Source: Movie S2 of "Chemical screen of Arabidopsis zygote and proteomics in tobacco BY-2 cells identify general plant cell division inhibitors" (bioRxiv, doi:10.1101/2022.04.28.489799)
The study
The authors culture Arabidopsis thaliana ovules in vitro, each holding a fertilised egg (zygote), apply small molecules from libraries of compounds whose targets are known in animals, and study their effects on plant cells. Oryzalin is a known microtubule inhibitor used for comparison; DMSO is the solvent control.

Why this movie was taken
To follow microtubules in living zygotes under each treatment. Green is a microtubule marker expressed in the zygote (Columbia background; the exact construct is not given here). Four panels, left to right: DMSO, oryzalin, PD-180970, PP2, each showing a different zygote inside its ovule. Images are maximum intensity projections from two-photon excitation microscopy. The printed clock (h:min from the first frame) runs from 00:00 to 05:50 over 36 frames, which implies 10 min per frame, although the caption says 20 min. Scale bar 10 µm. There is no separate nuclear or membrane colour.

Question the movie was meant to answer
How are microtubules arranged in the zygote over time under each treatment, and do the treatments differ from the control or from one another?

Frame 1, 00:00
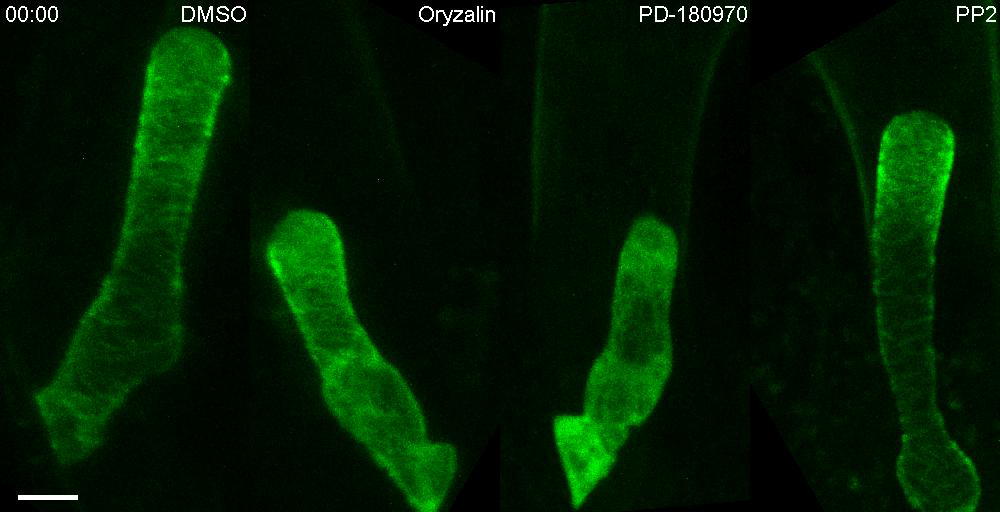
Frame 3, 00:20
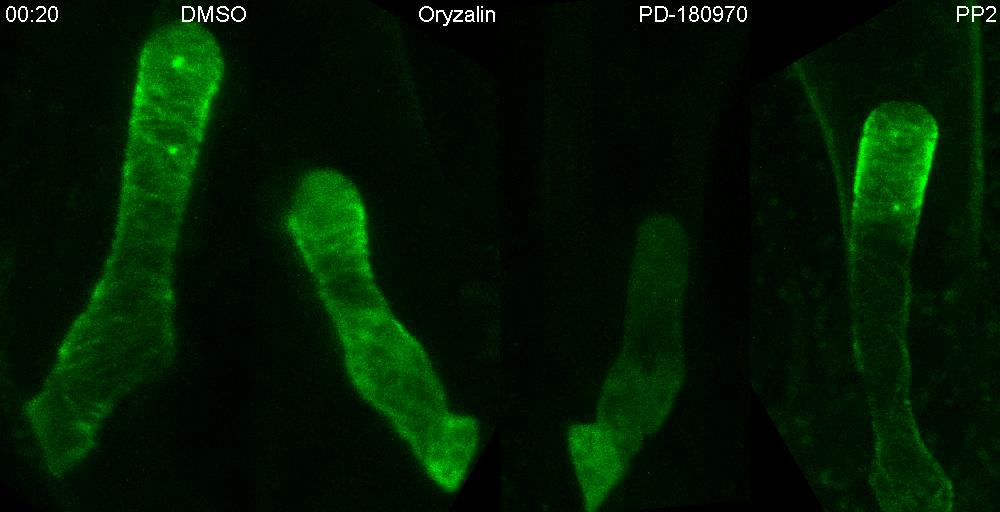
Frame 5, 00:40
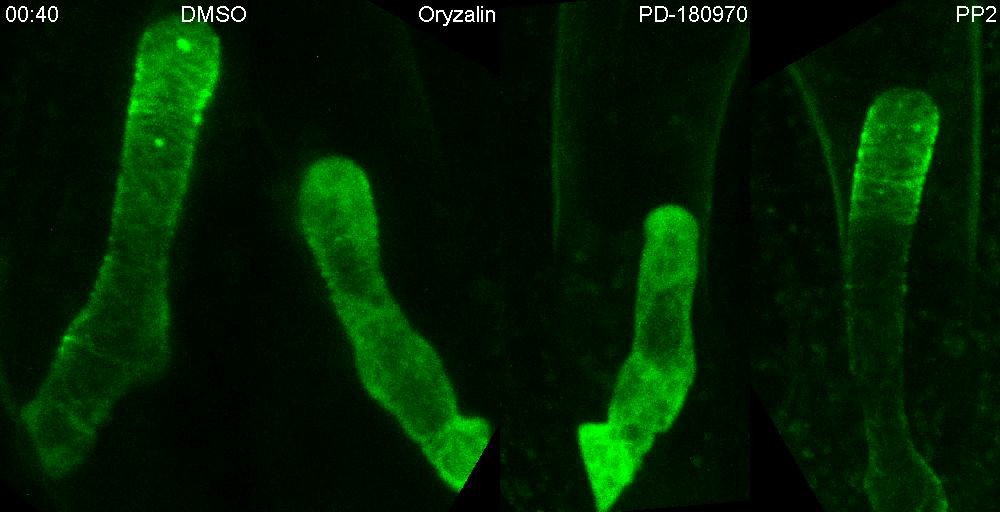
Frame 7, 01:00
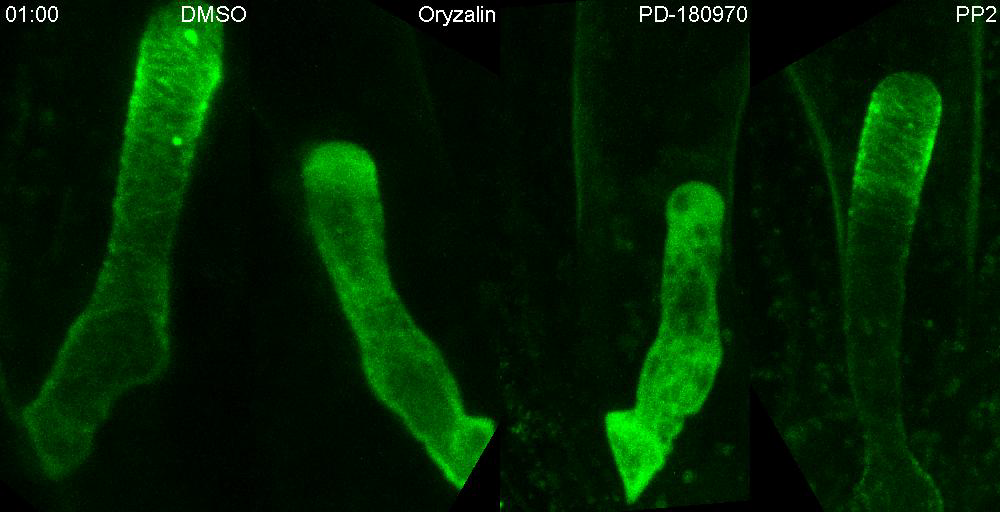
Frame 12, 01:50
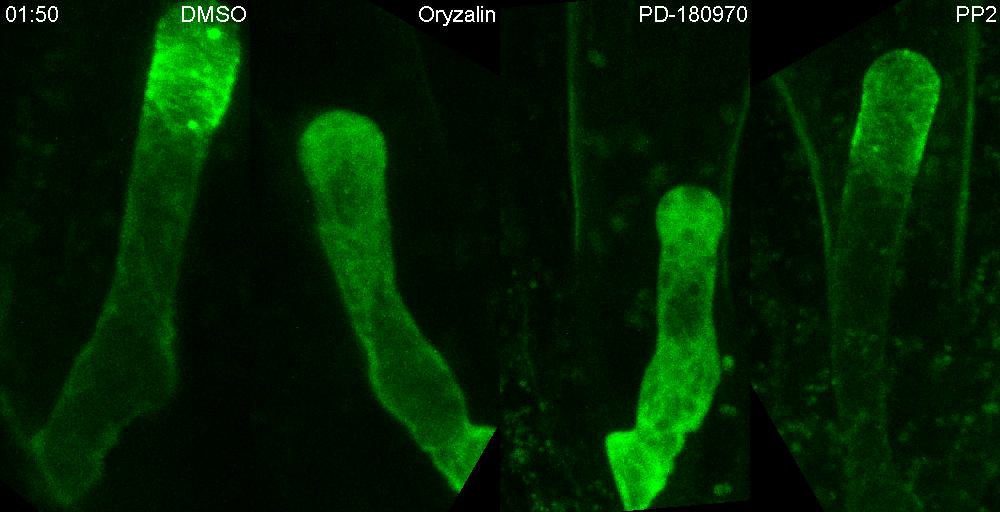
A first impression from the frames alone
Two compact marker foci lie along the axis long before the spindle. Seen: two bright foci appear early in both cells that later divide. In DMSO they keep a similar spacing over many frames, and the spindle later occupies the space between them. The two filament-free cells show no such pair. Known: flowering-plant cells lack centrosomes, and prospindle poles normally form at the nuclear surface shortly before mitosis. Inference: these could be long-lived nucleation sites at the two ends of the nucleus that set the spindle axis well in advance. Marker aggregates or bundle crossings are alternatives.

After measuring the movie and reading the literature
Two bright dots flank future spindle in zygote
In one untreated plant zygote out of four filmed, two bright dots of the microtubule marker stay about 16 micrometres apart for over three hours and are gone when the division spindle appears between their positions; whether they sit on the nucleus or do anything is untested.

Flowering-plant cells have no centrosomes, and their spindle poles normally take shape around the nucleus shortly before division. The first reader saw two bright dots in both dividing zygotes and asked whether they set the spindle axis hours ahead. A lasting pair is present in only one of the four zygotes, and in one of the two that form a spindle.

In that DMSO zygote the dots are real. The pair is seen from frame 3 to frame 13, and the apical dot to frame 14. They are 1.3-2 um wide and 16.5 +/- 1.3 um apart. Fig. 1H dates the same images 04:00 and 04:40, so frames are 20 minutes apart and the pair lasts about 3 h 20 min. From frame 15 they are gone. Synthetic spots of similar size and brightness would have been found 96-100% of the time outside the spindle, so the loss is real, although the saturated spindle could hide a spot in frames 15-16.

The PP2 zygote does not repeat this. Two isolated spots coincide only in frame 3. Spots as bright as in DMSO would be found 84-100% of the time, fainter ones only 32-84%, so a weaker pair cannot be ruled out. The two depolymerised zygotes have only transient spots.

Position on the nucleus is inferred. In one other DMSO zygote the nucleus is 11-14 um long and spans 5-7 to 17-20 um below the tip; the dots, by eye, lie at about 7 and 21 um.

A role in the spindle is untested, and what could be measured speaks against it. The PP2 cell makes a spindle without a comparable pair. The spindle tilts 20-28 degrees against 13 for the last pair axis and lies 3 um to the side. The basal dot wanders from -0.5 to +3.8 um off the midline and loosens beforehand. No filaments radiate from the dots. Nuclear label, gamma-tubulin, growing ends, washout and more cells are all missing.

I favour tubulin-rich bodies dispersed at mitosis, with passive marker aggregates a close rival that overlaps with it. Loss without return argues against inert autofluorescent bodies, but does not exclude them.

The apical dot is printed, unmarked, in Fig. 1H; Fig. 1K shows no such pair, and Fig. S1 has no zygote microtubules. The passages read do not mention dots. The nearest opened paper concerns liverwort polar organisers, which have asters. What is left as new is a pair of lasting marker dots in one zygote. The marker's 2016 paper could not be opened.

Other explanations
Percentages are judgements and overlap. (1) Passive aggregates of over-expressed Clover-TUA6, about 45%. For: compact, saturated, no filaments, 1 of 4 cells. Against: both lost within 20-40 min, as cortical arrays disassemble. (2) Nucleation sites or early prospindle poles, about 10%. For: location, timing, loss at spindle formation. Against: the failed predictions above and absence of a similar pair in PP2. (3) Autofluorescent or endocytic organelles, about 15%. For: spots occur inside the depolymerised PD-180970 cell (Fig. 1J) and around zygotes. Against: loss at mitosis without return. (4) Bundle crossings or end-on cortical microtubules, about 10% in DMSO. Fits the PP2 spots; against in DMSO: same shape and spacing over 11 frames at 20-min intervals. (5) Noise, repeated frames, display scaling: excluded for DMSO.

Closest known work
Nearest opened: PMC11112166 (passages), liverwort polar organisers. Same: two bodies on opposite sides of the preprophase nucleus. Differs: those have asters and gamma-tubulin, and the paper says stable MTOCs do not form in angiosperm cells. What is left as new is only the sight of a persistent pair of marker foci in one Arabidopsis zygote before mitosis. PMC9380777 (opened, passages): stress-induced kinesin-14 pole foci in Arabidopsis, formed during mitosis rather than hours before. PMC10739889 (opened, passages): same marker in elongating zygotes; word searches found no description of foci, its figures were not viewed. PMC3842039 (abstract only): gamma-tubulin complexes at the Arabidopsis nuclear surface. Kimata et al. 2016 PNAS, the marker's source and most likely place for an earlier mention, could not be opened.

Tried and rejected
A matching pair in PP2: only frame 3 has two isolated spots, and injected foci-strength spots are recovered 84-100% of the time, though half-strength only 32-84%. Predicting spindle tilt from the pair: no better than the cell axis. Registration on the cell base drifted by about 40 px by frame 14, so growth-corrected speeds were dropped. Automatic tip detection failed on the printed label. Movie S1 segmentation was unreliable for oryzalin, and PP2 was already mitotic; neither was used. Sampled S3 and S7 frames are too coarse. S4-S6 were not opened: they show BY-2 or moss timed from anaphase onset.

